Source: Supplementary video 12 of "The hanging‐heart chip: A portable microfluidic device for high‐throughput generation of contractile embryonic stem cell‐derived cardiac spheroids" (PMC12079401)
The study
The authors culture mouse embryonic stem cells (D3 line) as embryoid bodies in hanging drops on a portable chip with an array of 50 through-holes, each 2 mm wide. They let them differentiate towards heart muscle and test how the spheroids respond to drugs.

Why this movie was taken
It belongs to a set of before/after recordings for isoproterenol at 0, 0.01 and 1 µM. By its caption, this is the 'after' recording at 0 µM (printed as 'μm'), the control kept in medium without isoproterenol. Drug-test spheroids were seeded at 3 × 10^4 cells/mL, cultured for 12 days and exposed for 10 min on the chip. The view is a single panel with one spheroid; no fluorescent marker is described for these recordings. The methods give a camera rate of 25 frames/s; the file has 250 frames, about 10 s if none were dropped. There is no printed clock or scale bar.

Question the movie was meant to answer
Does the spheroid show repeated movement after the control treatment and, if so, how often, how regularly and in which part?

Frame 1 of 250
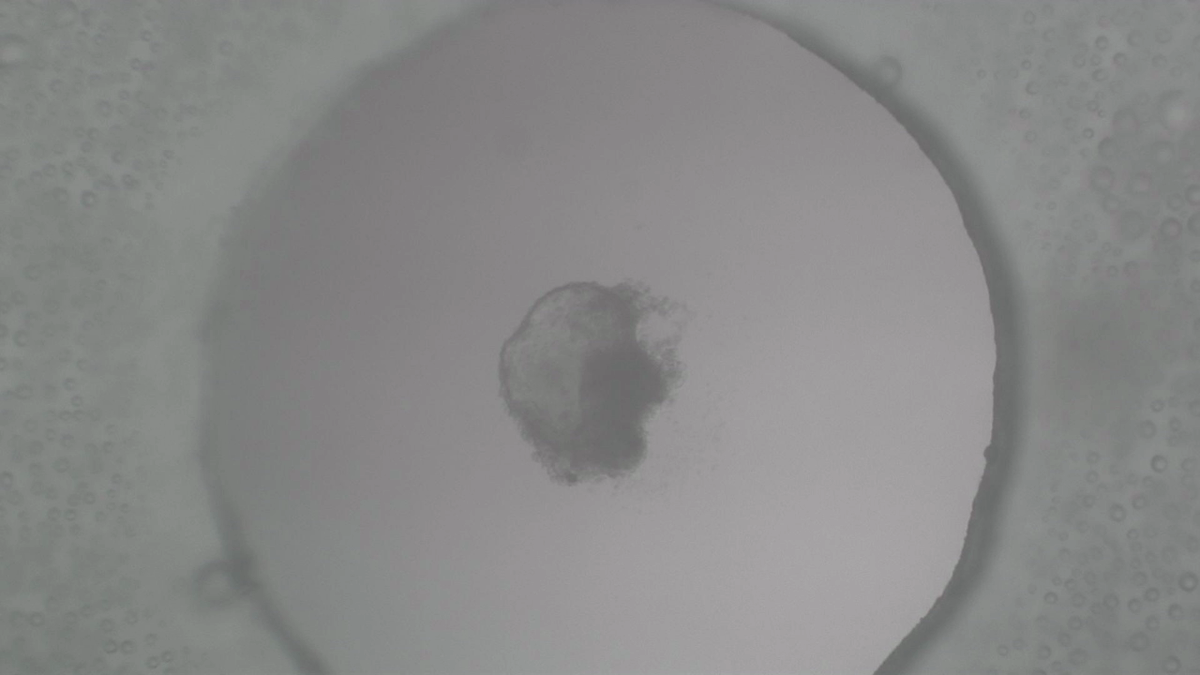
The embryoid body hanging in this drop is a three-dimensional aggregate of differentiating mouse embryonic stem cells. After 12 days, some cells in such aggregates have usually become cardiomyocytes, alongside endoderm and other lineages. In embryonic stem cell-derived heart muscle generally, pacemaker-like cells depolarise spontaneously through membrane currents and calcium cycling. Gap junctions pass the excitation on, calcium released inside each cell drives actomyosin shortening, and the contracting patch tugs passive neighbours along. Isoproterenol would normally speed this rhythm through β-adrenergic receptors and cAMP. This control received none, so any beating here should reflect intrinsic pacing.

The body has lost spherical symmetry and is about half a millimetre across, judged against the 2 mm hole. One side is a translucent lobe with a thin, smooth rim, probably a fluid-filled cyst lined by epithelium, as in other maturing embryoid bodies. The other side is opaque, so its cells are thicker or more tightly packed. Ragged, loosely attached material along the dense side suggests cell shedding or death. Without a marker, opacity cannot identify muscle, and one still frame cannot show contraction. The coming frames must reveal whether one region shortens and recoils repeatedly, or whether the whole body merely drifts in its drop.

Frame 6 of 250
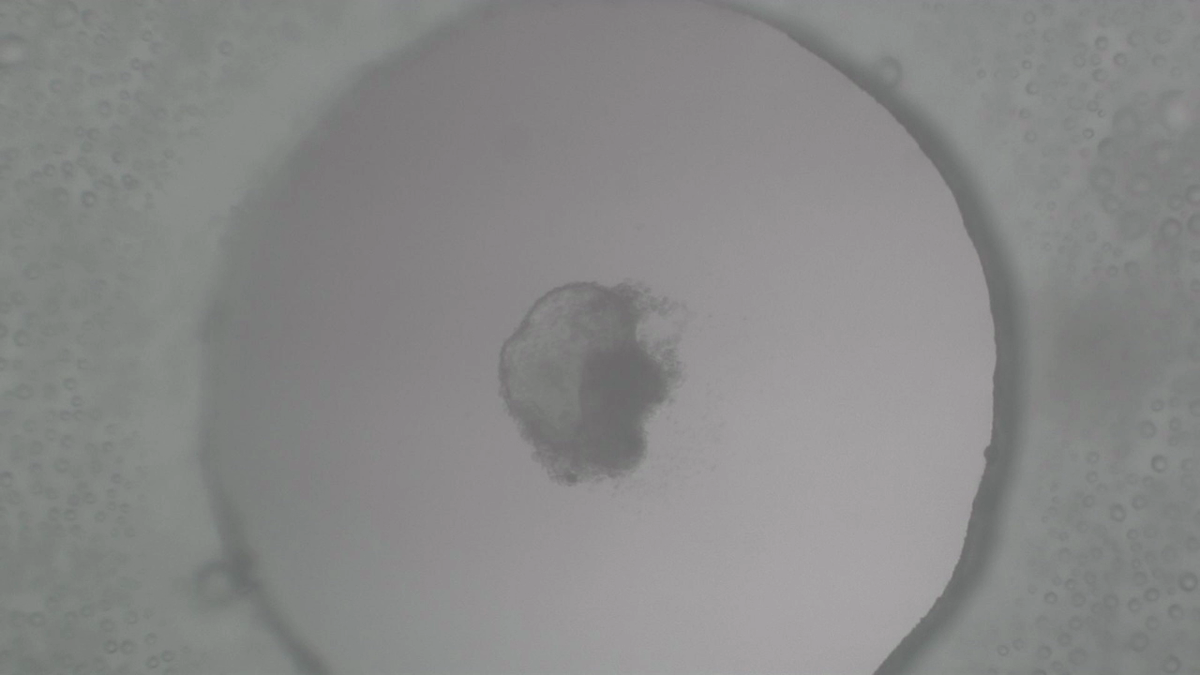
The embryoid body shows no resolvable contraction over these five frame intervals, about 0.2 s at the stated camera rate. The cyst-like lobe keeps its outline, the dense side neither shortens nor recoils, and the loose cells along its edge are not tugged. The body also holds its position within the hole, so drift in the drop is negligible so far, and this gives a steady baseline for spotting a later twitch.

Such a short quiet spell does not mean the tissue lacks working muscle. Beating mouse embryoid bodies often contract about once or twice a second, so 0.2 s can fall entirely within the relaxed phase. If cardiomyocytes are present, their calcium may be low while pacemaker-like cells depolarise slowly towards threshold. Equally, the muscle could be absent, quiescent, or too small or deep to deform the visible outline. These frames cannot separate those possibilities.

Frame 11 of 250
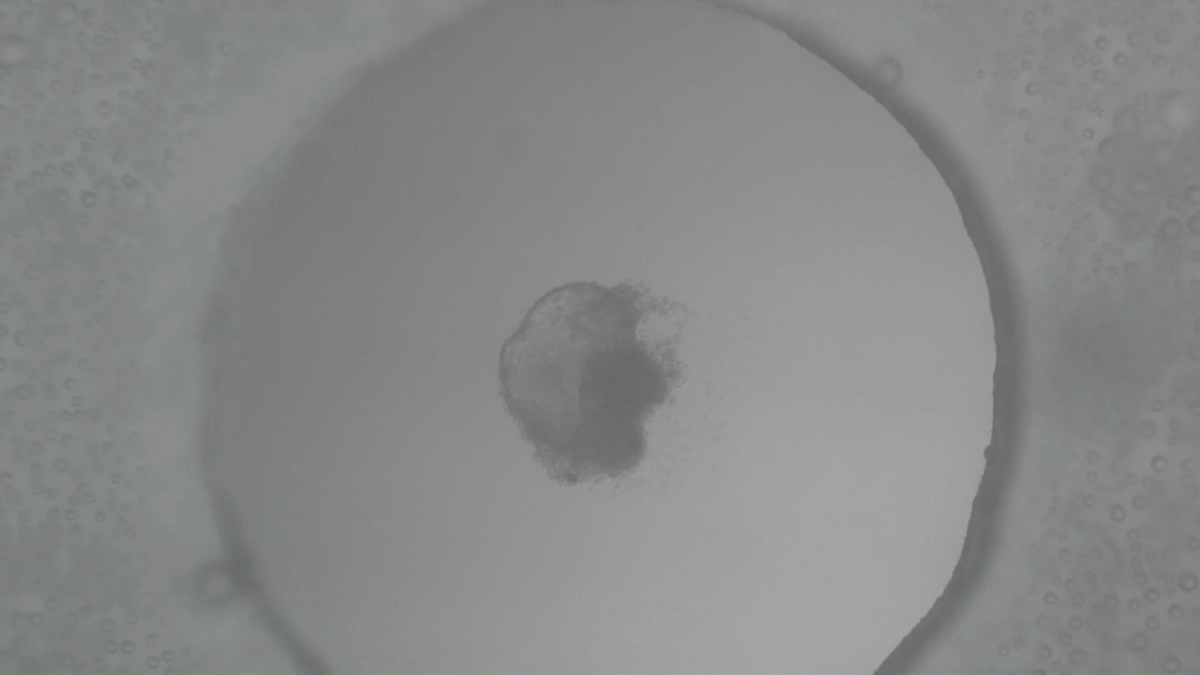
The embryoid body contracts once in this interval, so it does contain working muscle. The twitch starts around frame 7, peaks at frame 8 (about 0.28 s) and is mostly spent by frame 11. The tissue between the cyst-like lobe and the pale gap is pulled about 3 µm toward the dense mass, the nearby frayed cells are drawn in with it, and the opposite pole of the body moves slightly the other way. The chip does not move with it, so this is shortening and not a jolt of the stage.

The pull lasts only about 0.1 s at half its height. So brief a rise and fall, with recoil to the starting position, fits a cardiomyocyte twitch: calcium released in the cell switches on actomyosin, and its rapid removal lets the stretched passive tissue spring back. Without isoproterenol, the trigger was probably spontaneous firing of pacemaker-like cells. One twitch gives no rate yet, and the movement is too small to notice easily beside the flicker of the lighting.

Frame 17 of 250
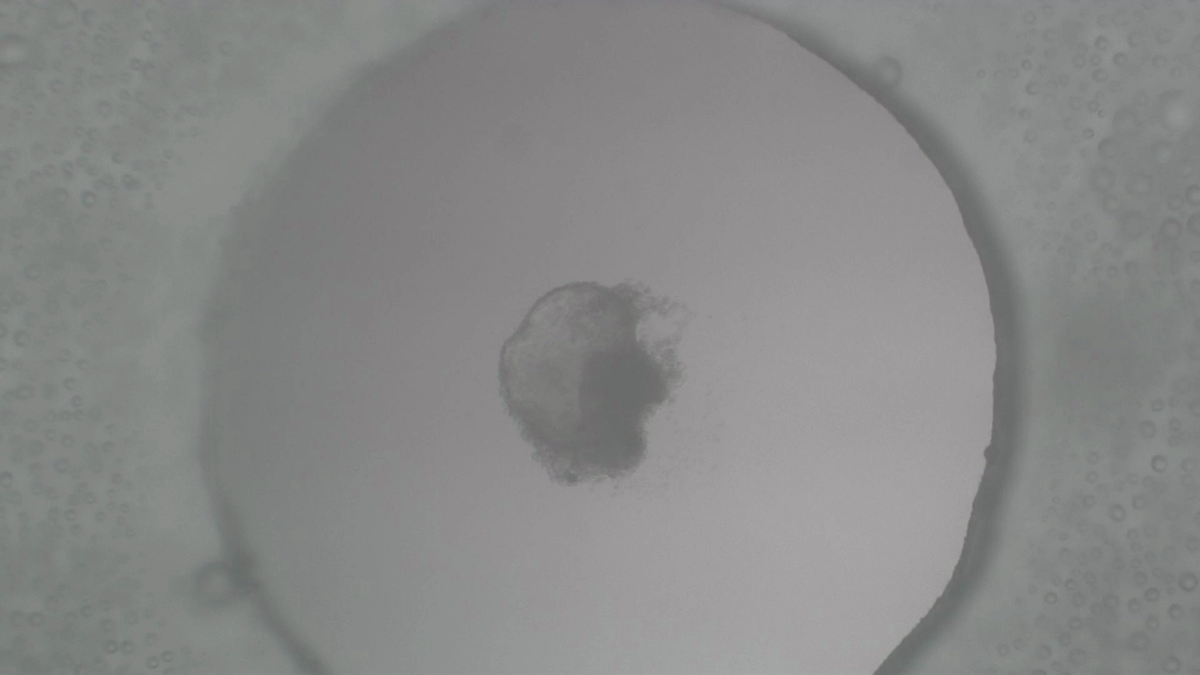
The muscle of the embryoid body finishes relaxing and stays slack through frame 17 (about 0.64 s). The tissue beside the pale gap returns to its pre-twitch position by about frame 13, and the dense mass and frayed cells settle with it, so the twitch left no lasting shortening.

In cardiomyocytes generally, this is the phase when calcium is pumped back into the sarcoplasmic reticulum or exchanged out of the cell, crossbridges detach, and pacemaker-like cells begin to drift back toward threshold. Full recoil also means that the passive tissue is elastic enough to reset the muscle's length between beats. Slight brightness changes extend to the empty medium and chip, so they do not report cell activity. With one twitch seen, a rhythm cannot yet be told from a single isolated firing.

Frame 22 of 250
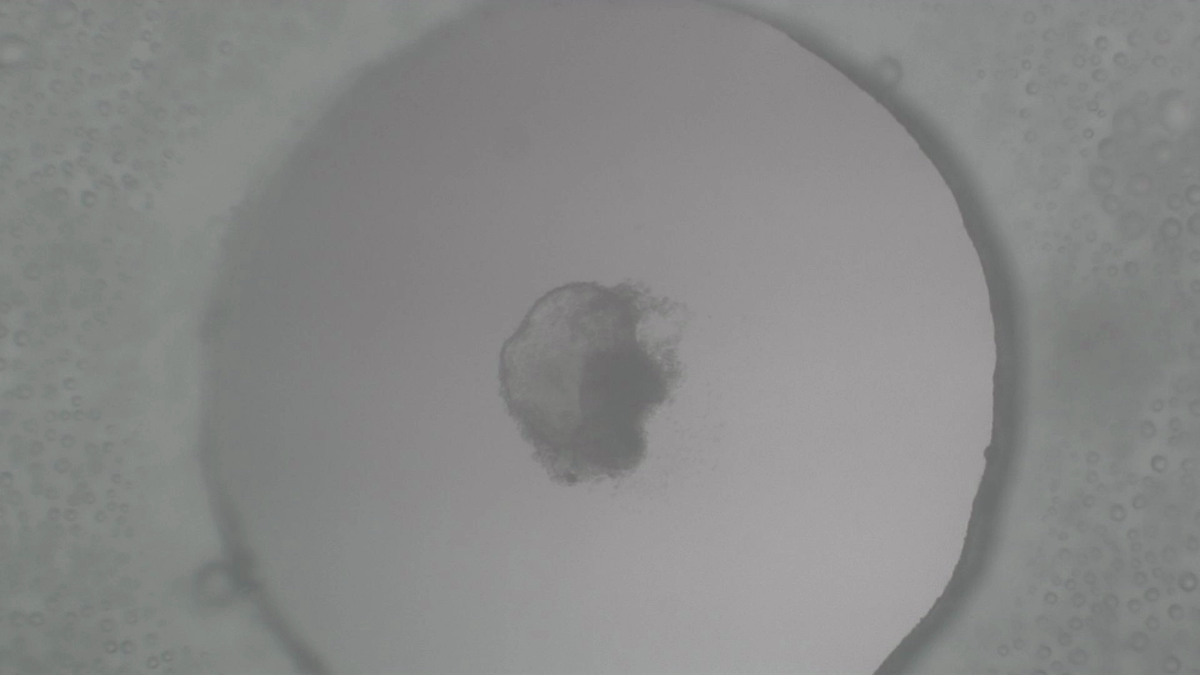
The embryoid body rests between contractions through frame 22, about 0.84 s into the recording at the stated camera rate. The tissue beside the pale gap holds its relaxed position, the dense mass keeps its notched edge, and the frayed cells are not tugged.

About 0.56 s has now passed since the peak of the twitch, so if this muscle beats regularly it does so at less than about 1.8 per second. That pause is several times longer than the twitch itself, as expected if the interval is set mainly by slow diastolic depolarisation of pacemaker-like cells and not by the time the muscle needs to relax. Without isoproterenol there is no added β-adrenergic drive to shorten it. A second twitch is needed before this counts as a rhythm.

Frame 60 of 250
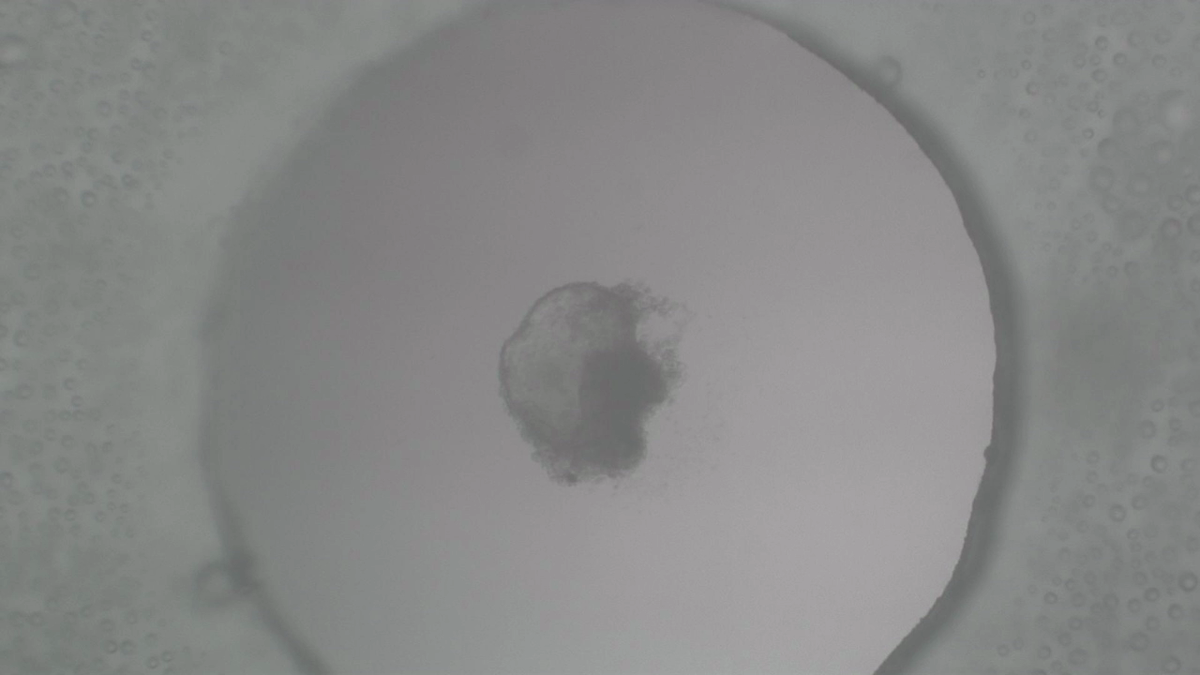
The embryoid body contracts twice more, at frames 27 and 47 (about 1.0 and 1.8 s), which turns the single twitch into a rhythm. The two intervals are 0.76 and 0.80 s, close to 1.3 beats per second at the stated camera rate, within the range common for mouse embryoid bodies. By frame 60 the tissue is relaxed again.

Each beat repeats the same movement. The tissue between the cyst-like lobe and the pale gap is pulled about 2.6 µm toward the dense mass and springs back, while the edge and far pole of the dense mass move up to about 1 µm toward it. Two sides approaching each other show internal shortening and not whole-body drift, and place the muscle probably at or near their junction. The opaque core has too little contrast for its own motion to be followed, so it could be the puller or a passive anchor. The rhythm needs no isoproterenol, so it reports intrinsic pacing.

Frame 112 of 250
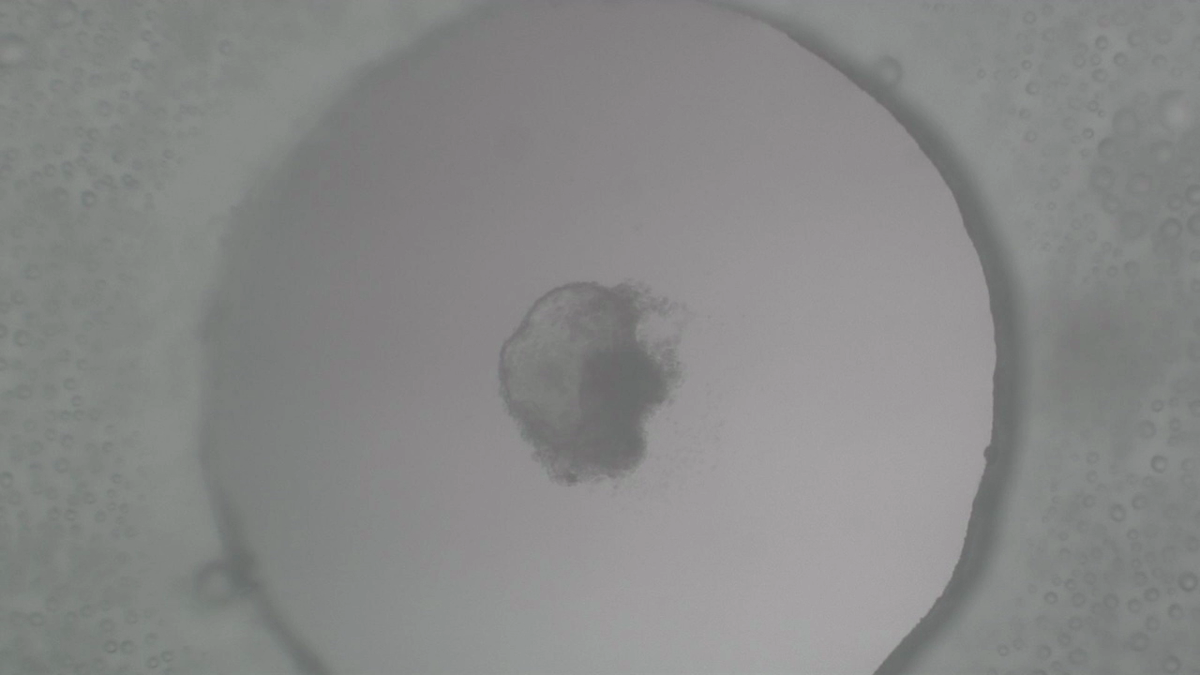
The embryoid body keeps its intrinsic rhythm, with beats at frames 67, 87 and 107 (about 2.6, 3.4 and 4.2 s), each 0.80 s after the one before. By frame 112 the last twitch has relaxed. The tissue beside the pale gap again makes the largest excursion, about 2.3 to 2.8 µm.

The thin outer rim of the cyst-like lobe moves too, but only about 0.6 µm, and outward. It therefore behaves like a passive wall, probably pushed by the fluid it encloses when the neighbouring muscle squeezes or tugs the lobe. The far pole of the dense mass moves in the same 0.04 s frame as the tissue beside the gap. That fits muscle cells coupled tightly enough, by gap junctions in heart tissue generally, to shorten together, although a pull passed on mechanically would look just as immediate. A lighting fluctuation of similar rate crosses the cell-free medium, but it cannot shift tissue in opposite directions.

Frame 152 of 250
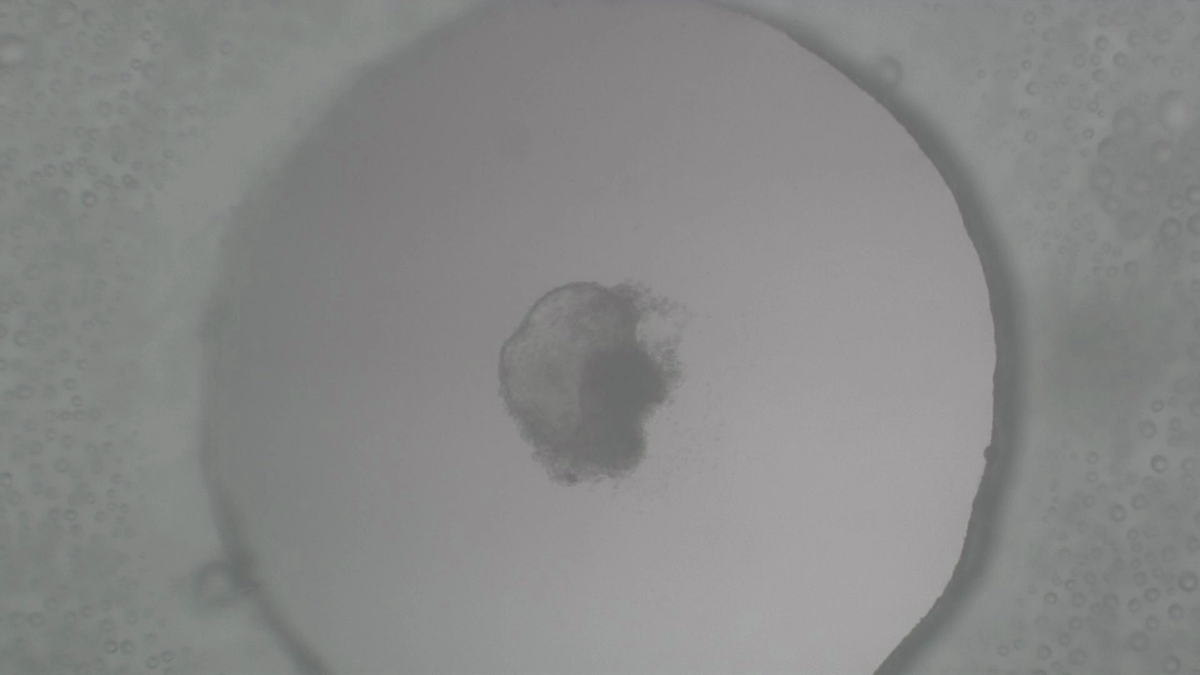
The embryoid body beats at frames 127 and 146 (about 5.0 and 5.8 s), and frame 152 falls in the relaxed phase after the second. The intervals are 0.80 and 0.76 s, a difference of one camera frame, so the rhythm is regular to within what this recording can resolve. Such steadiness suggests one dominant pacemaker site setting the pace for all the muscle that moves here, because competing sites would probably give uneven intervals or shifting patterns of movement.

The tissue beside the pale gap is drawn about 3 µm toward the dense mass on both beats. The loose cells follow as passengers: those nearest this tissue move about 2 µm inward with the twitch, while those farther round the gap move about 0.5 µm and lag by roughly a frame, as a loosely attached, passive mass would. Position alone cannot identify the pacemaker, which would need calcium or voltage imaging.

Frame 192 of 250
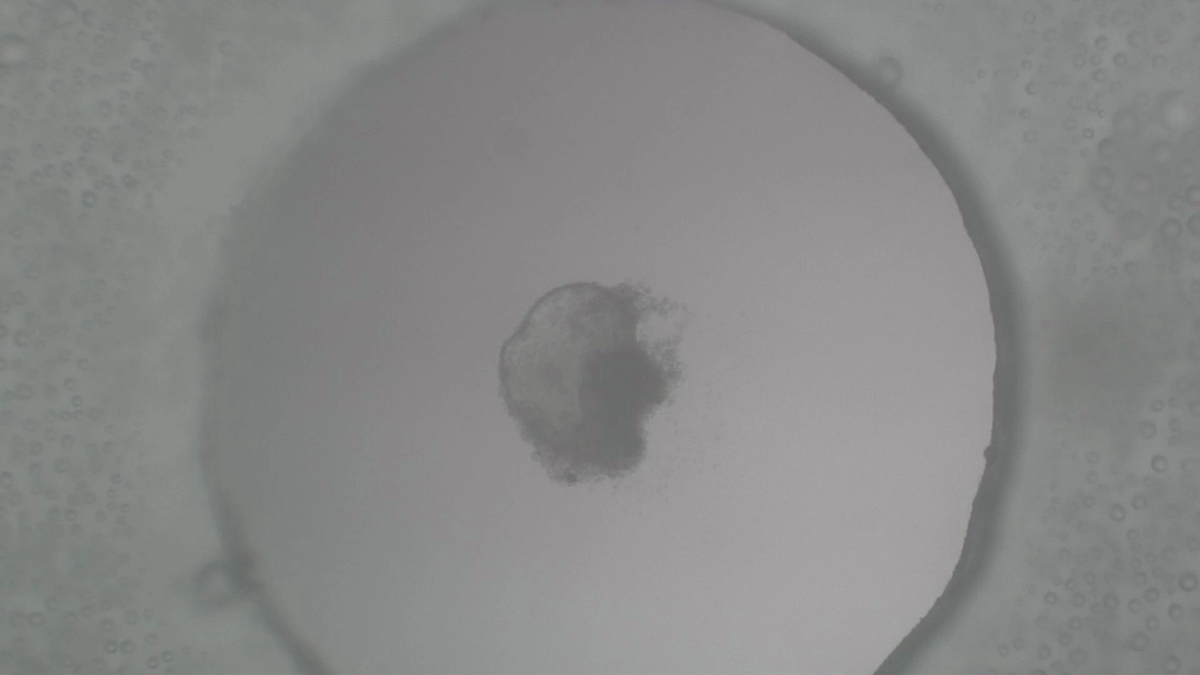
The embryoid body beats at frames 166 and 186 (about 6.6 and 7.4 s), still 0.80 s apart, and has nearly relaxed by frame 192. Its pull on the tissue beside the pale gap is 2.5 to 2.7 µm, much as in earlier beats, so neither the pace nor the size of contraction is visibly running down. That fits a stable cycle in which each beat releases a similar calcium load and the store refills before the next.

The movement stays local. The tissue beside the gap and the adjoining frayed cells move most, the dense edge and far pole approach slightly, and the cyst-like rim moves least. The faint specks shed beside the dense mass show no clear rocking, so this small twitch barely stirs the surrounding drop. The control medium contained no isoproterenol, so the steady rate is what unstimulated pacing should look like, and any drug effect would have to stand out against it.

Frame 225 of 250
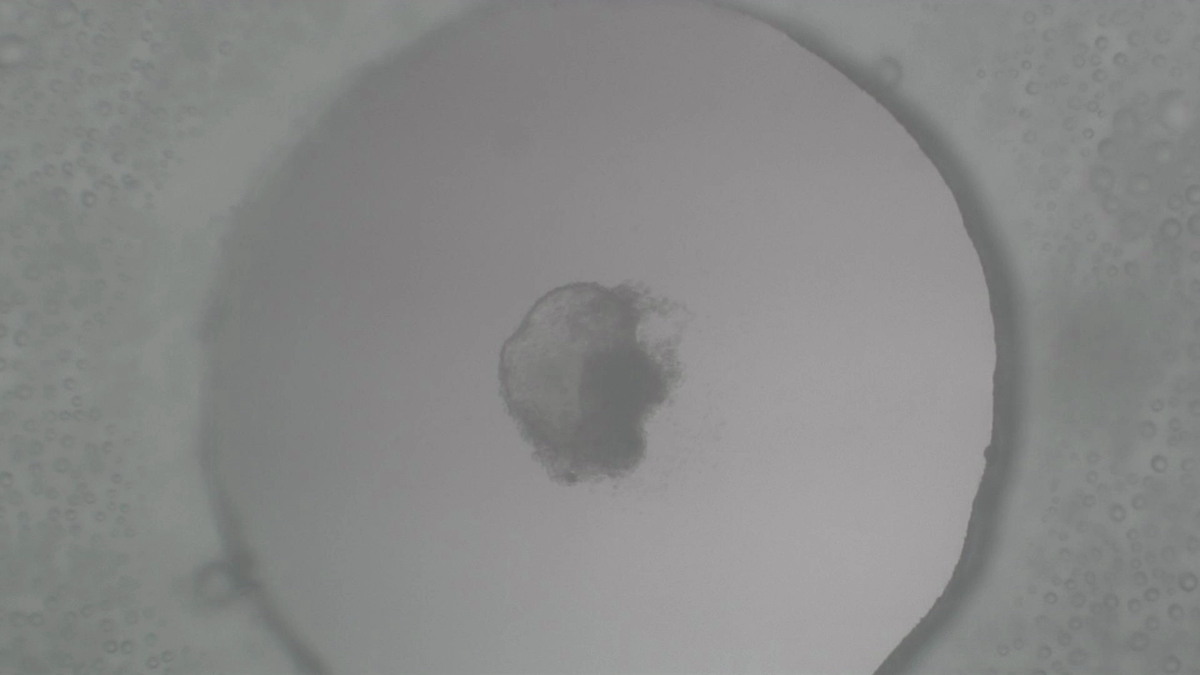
The embryoid body beats at frame 206 (about 8.2 s), 0.80 s after the previous beat, and frame 225 itself catches the next contraction on its upstroke. At that moment the tissue beside the pale gap is already moving toward the dense mass and the adjoining frayed cells are being pulled in. Onset to peak takes only two or three frames, about 0.1 s, and recoil takes somewhat longer, the usual asymmetry of a cardiac twitch because calcium is released faster than it is cleared.

Beneath the beating, the body also turns very slowly in its drop. Since the start its frayed side has crept by about 1 to 1.5 µm while the cyst-like lobe has hardly moved. This creep builds up gradually and does not reverse with each beat, so it probably reflects slow fluid motion or settling and not sustained muscle shortening. The loose cells may mean poor tissue condition at that edge, but the muscle itself is working regularly.

